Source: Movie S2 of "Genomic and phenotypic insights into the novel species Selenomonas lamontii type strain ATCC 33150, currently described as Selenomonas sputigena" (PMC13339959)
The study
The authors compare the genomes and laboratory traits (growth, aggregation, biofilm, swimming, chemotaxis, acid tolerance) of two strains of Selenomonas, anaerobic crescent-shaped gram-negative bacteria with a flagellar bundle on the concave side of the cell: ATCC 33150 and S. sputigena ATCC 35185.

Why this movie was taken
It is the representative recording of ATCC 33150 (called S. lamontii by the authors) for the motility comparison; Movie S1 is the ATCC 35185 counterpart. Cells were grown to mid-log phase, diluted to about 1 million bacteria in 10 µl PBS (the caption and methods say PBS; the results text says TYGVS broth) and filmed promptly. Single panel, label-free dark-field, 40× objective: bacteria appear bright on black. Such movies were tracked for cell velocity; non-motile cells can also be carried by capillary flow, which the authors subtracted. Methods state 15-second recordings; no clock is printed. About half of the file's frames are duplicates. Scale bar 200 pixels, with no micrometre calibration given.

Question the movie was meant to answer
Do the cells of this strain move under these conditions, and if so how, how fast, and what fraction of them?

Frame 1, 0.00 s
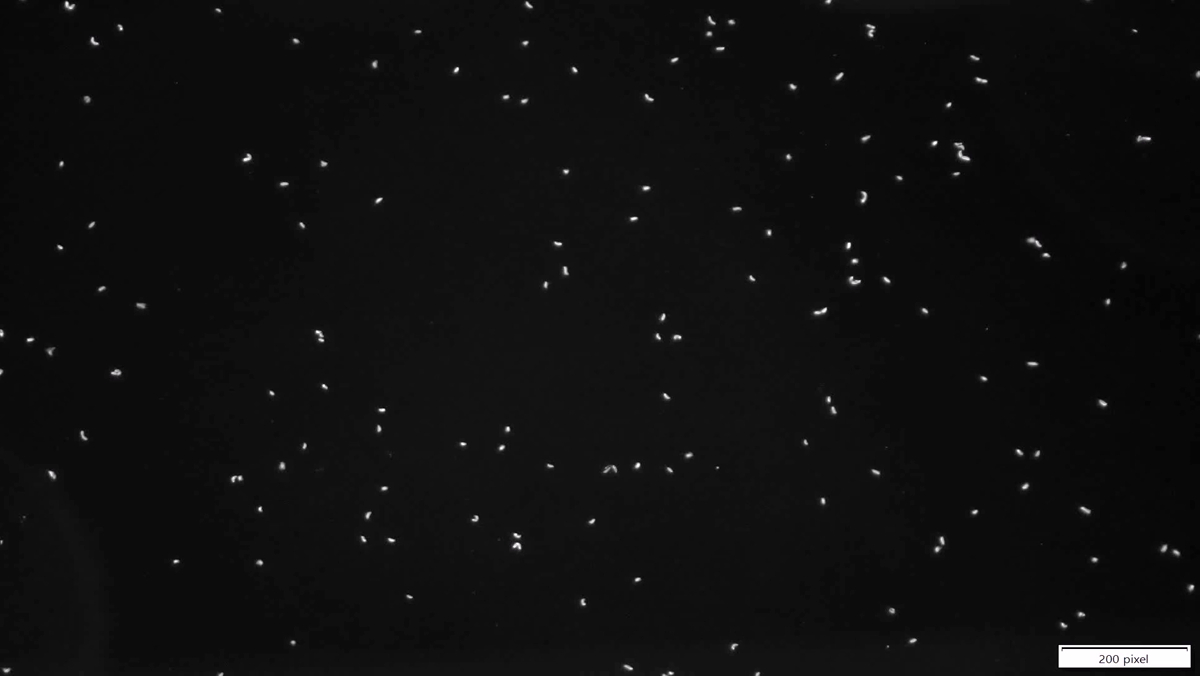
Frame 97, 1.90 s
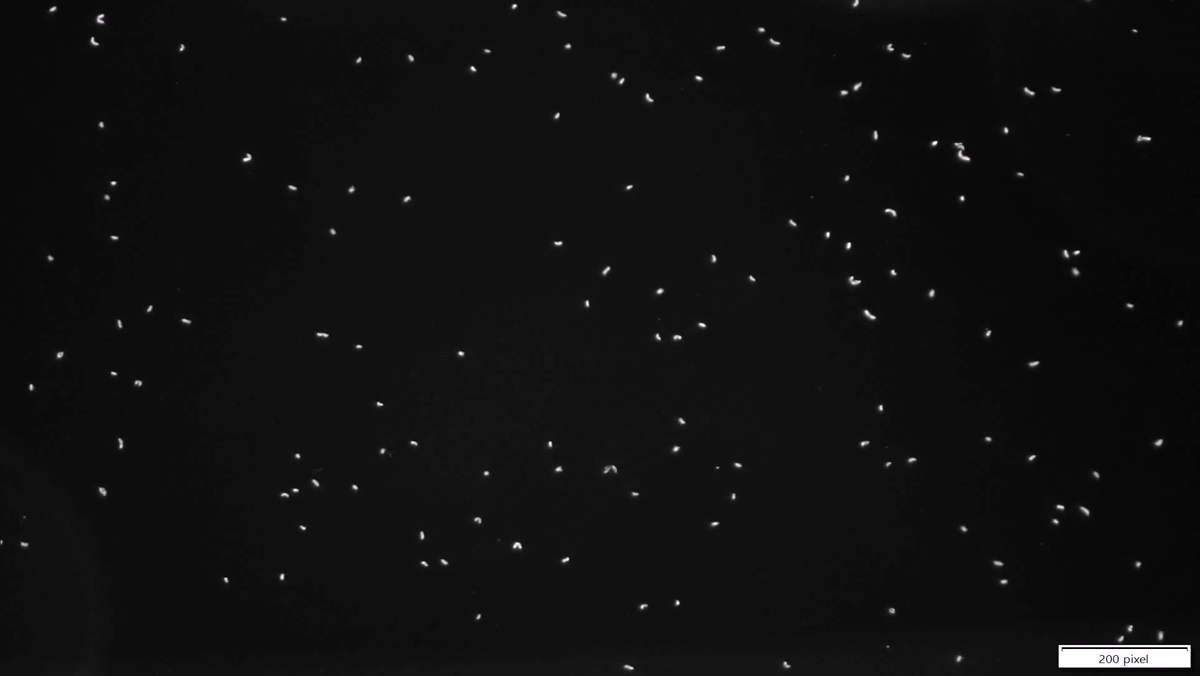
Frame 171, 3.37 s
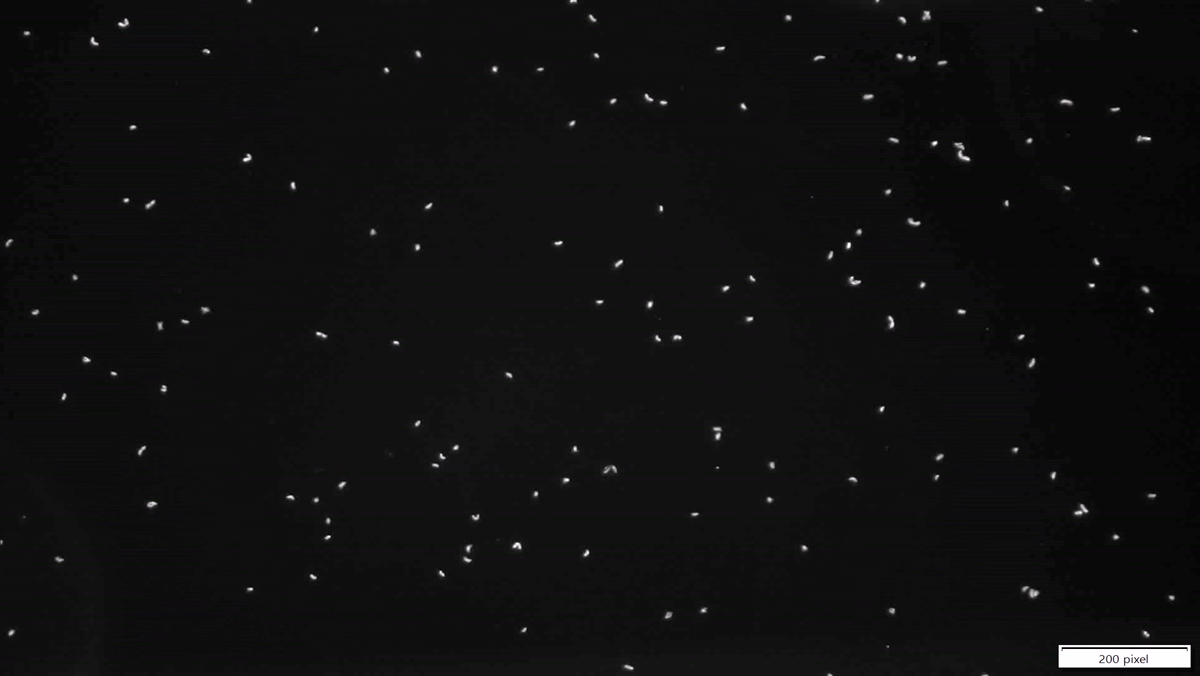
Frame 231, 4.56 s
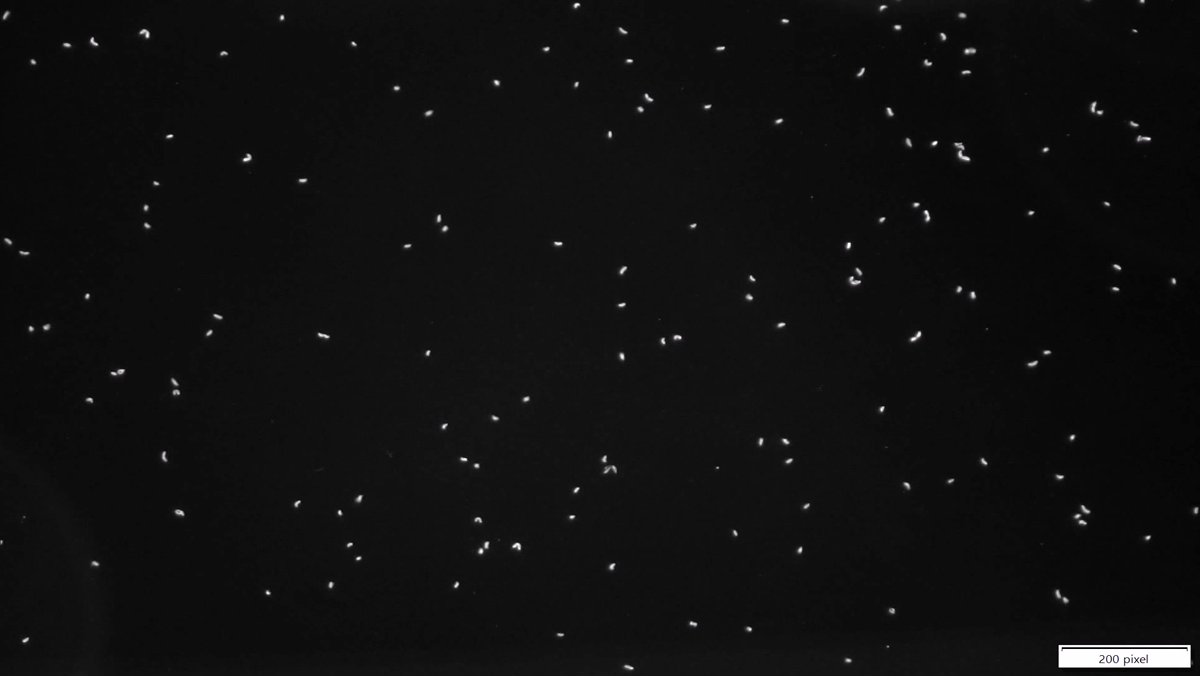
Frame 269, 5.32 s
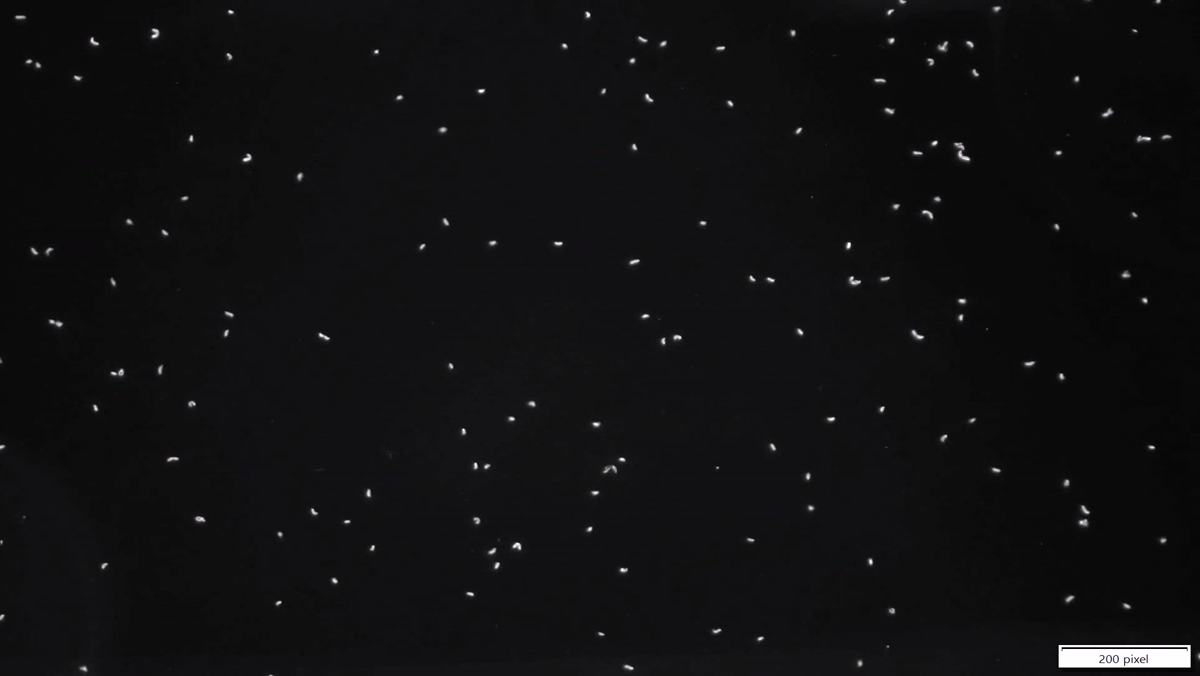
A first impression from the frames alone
Nearly all long turning runs go clockwise. Seen: runs that turn more than 90° are almost all clockwise in the image (about 90 against 3 in the earlier count, with examples at 3.37, 4.56, 6.83 and 8.13 s), in every part of the field and whatever the heading relative to the stream. Known: E. coli circles clockwise beside solid glass and anticlockwise beside air, because bundle and body counter-rotate against wall drag. The background does not predict one handedness for a crescent cell whose bundle sits on its flank. Inference: either nearly all swimmers hug one solid surface and a flank bundle generates the same wall torque as a polar one, or the cell and bundle have their own handedness. The purity of the bias is the striking part, since a mixed-depth population should show both senses. It also matters for the measurement: net displacement under-reports the speed of cells that loop back to their start.

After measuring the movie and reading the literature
Swimming Selenomonas cells turn almost only clockwise
In one movie of a crescent-shaped mouth bacterium, 86 of the 90 strongly turning swimming runs bend clockwise in the image; swimming beside one glass surface is the likely cause, but this was not tested.

Selenomonas cells are crescents with a flagellar bundle on the hollow side, and how they swim is little studied. The first reader noticed that long turning runs in this movie are nearly all clockwise in the image. That holds: 86 of 90 runs turning more than 90° are clockwise (57 tracks against 4), as are 28 of 28 complete loops, 63 of 67 active tracks and 82 of 87 longer runs not chosen for turning. The bias appears in every quadrant, each third of the movie and at every heading. Its purity varies with settings, from 56:1 to 113:15. Weakly moving tracks show none (45% clockwise). One counter-clockwise swimmer looks real.

The cause was not tested. That would need turning sense at both glass surfaces and in mid-depth, and this file offers one unrecorded depth. The substitutes went against or failed to support a simple wall effect: turning rate did not vary with drift speed or brightness, swimmers drift like weakly moving cells, and the relation of rate to speed changed sign with the way it was measured. All are crude.

Wall circling remains the best explanation, at about 65%. E. coli circles clockwise at no-slip walls. H. pylori circles clockwise when pushing, counter-clockwise when pulling, and only clockwise in a mutant lacking cheY. Stuck cells in the layer, and the greater brightness of slower weakly moving cells, suggest the focus lay near one surface. The reader's premise of mixed depths is therefore doubtful, and purity alone is not surprising. A contribution from the flank bundle's own geometry is the main rival; models show that flagellar placement can reverse circling.

Tracks with several turning runs keep one sense in 28 of 29 cases, and 20 of 27 sharp flips have clockwise turning on both sides. If a wall is the cause, this suggests that drive seldom reverses; that is inference.

The glass surface and any mirroring by the camera are unreported, so true handedness cannot be assigned. The reader's caution about speed is modest: chord is 0.69-0.74 of path in curved runs, and the authors used mean track velocity, not net displacement.

Movie S1 has no swimmers to score, so repetition is untested. The paper says nothing on path shape; Fig 6 could not be opened as an image. I found no report of turning sense in Selenomonas. This is one movie's new case of a known behaviour.

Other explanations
1. Cell or flank-bundle chirality contributing to turning, alone or combined with a surface: about 25%. For: no measured dependence on the height proxies. Against: in bulk a chiral swimmer makes a 3-D helix seen in both senses, so one image sense still needs an orienting surface (inference).
2. Flat crescent steering along its own curve: about 3%. A crescent can lie on either face and should give both senses (inference); 86 of 90 do not.
3. Stream shear turning the cells: about 3%. Against: 77-82% CW in every heading bin; weakly moving tracks 45% CW. Partly for: the broader class of non-running tracks has a weak CW bias, 64-68%.
4. Tracking, duplicate-frame or drift-subtraction artefact: under 2%. Against: lab-frame counts 80:5, Movie S1 rotary ratio about 1, arcs visible in overlays.
5. Mirrored camera: would rename the sense, not remove the bias; not testable here.

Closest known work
Nearest: PMC7834020 (opened). H. pylori beside glass: CW when the left-handed bundle pushes, CCW when it pulls; cheY mutant exclusively CW in over 150 cells. Same: near-exclusive CW circling. Differs: polar flagella, known wall and view, genetic test.
PMC4438609 (opened): E. coli simulation, CW at no-slip and CCW at perfect-slip surfaces.
PMC13078776 (opened): E. coli CW above a solid surface; cites Caulobacter CCW from the liquid side.
PMC6356978 (opened): two-flagella model; placement and angle can reverse circling or let the swimmer escape.
PMC10202936 (opened at passages): S. sputigena tumbling, multidirectional surface motion; no turning sense in the passages read.
PMC5822344 (abstract only): E. coli CCW at an air-liquid interface.
Left as new: a count of turning sense in a Selenomonas, in one movie. No such report was found in the open literature searched.

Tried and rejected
- Drift as height proxy: CW in 8/8, 11/12, 14/16, 11/11, 9/10, 9/9 active tracks from slow to fast drift, no rate trend. Does not support, and cannot exclude, wall torque.
- Speed against turning rate: conflicting signs. The speed-radius correlation is partly built in, since radius is speed over rate.
- Sharp flips: 27 events; 20 CW on both sides, 7 not, of which 4 switch sense by more than 20° on each side. Some may be tight loops, so the no-reversal reading is weak. The earlier 564 of 3788 count used overlapping windows and is dropped.
- Body axis against velocity: 506 of 823 fast instants within 15°; motion blur biases this towards alignment.
- Fine wobble in non-running tracks: 64-68% CW. Stuck cells' low-frequency spectrum is 1.2 CW/CCW, so small spectral ratios are not trusted.
- First tracker (7 px link) fragmented swimmers; replaced.
- No micrometre calibration; no absolute speeds claimed.

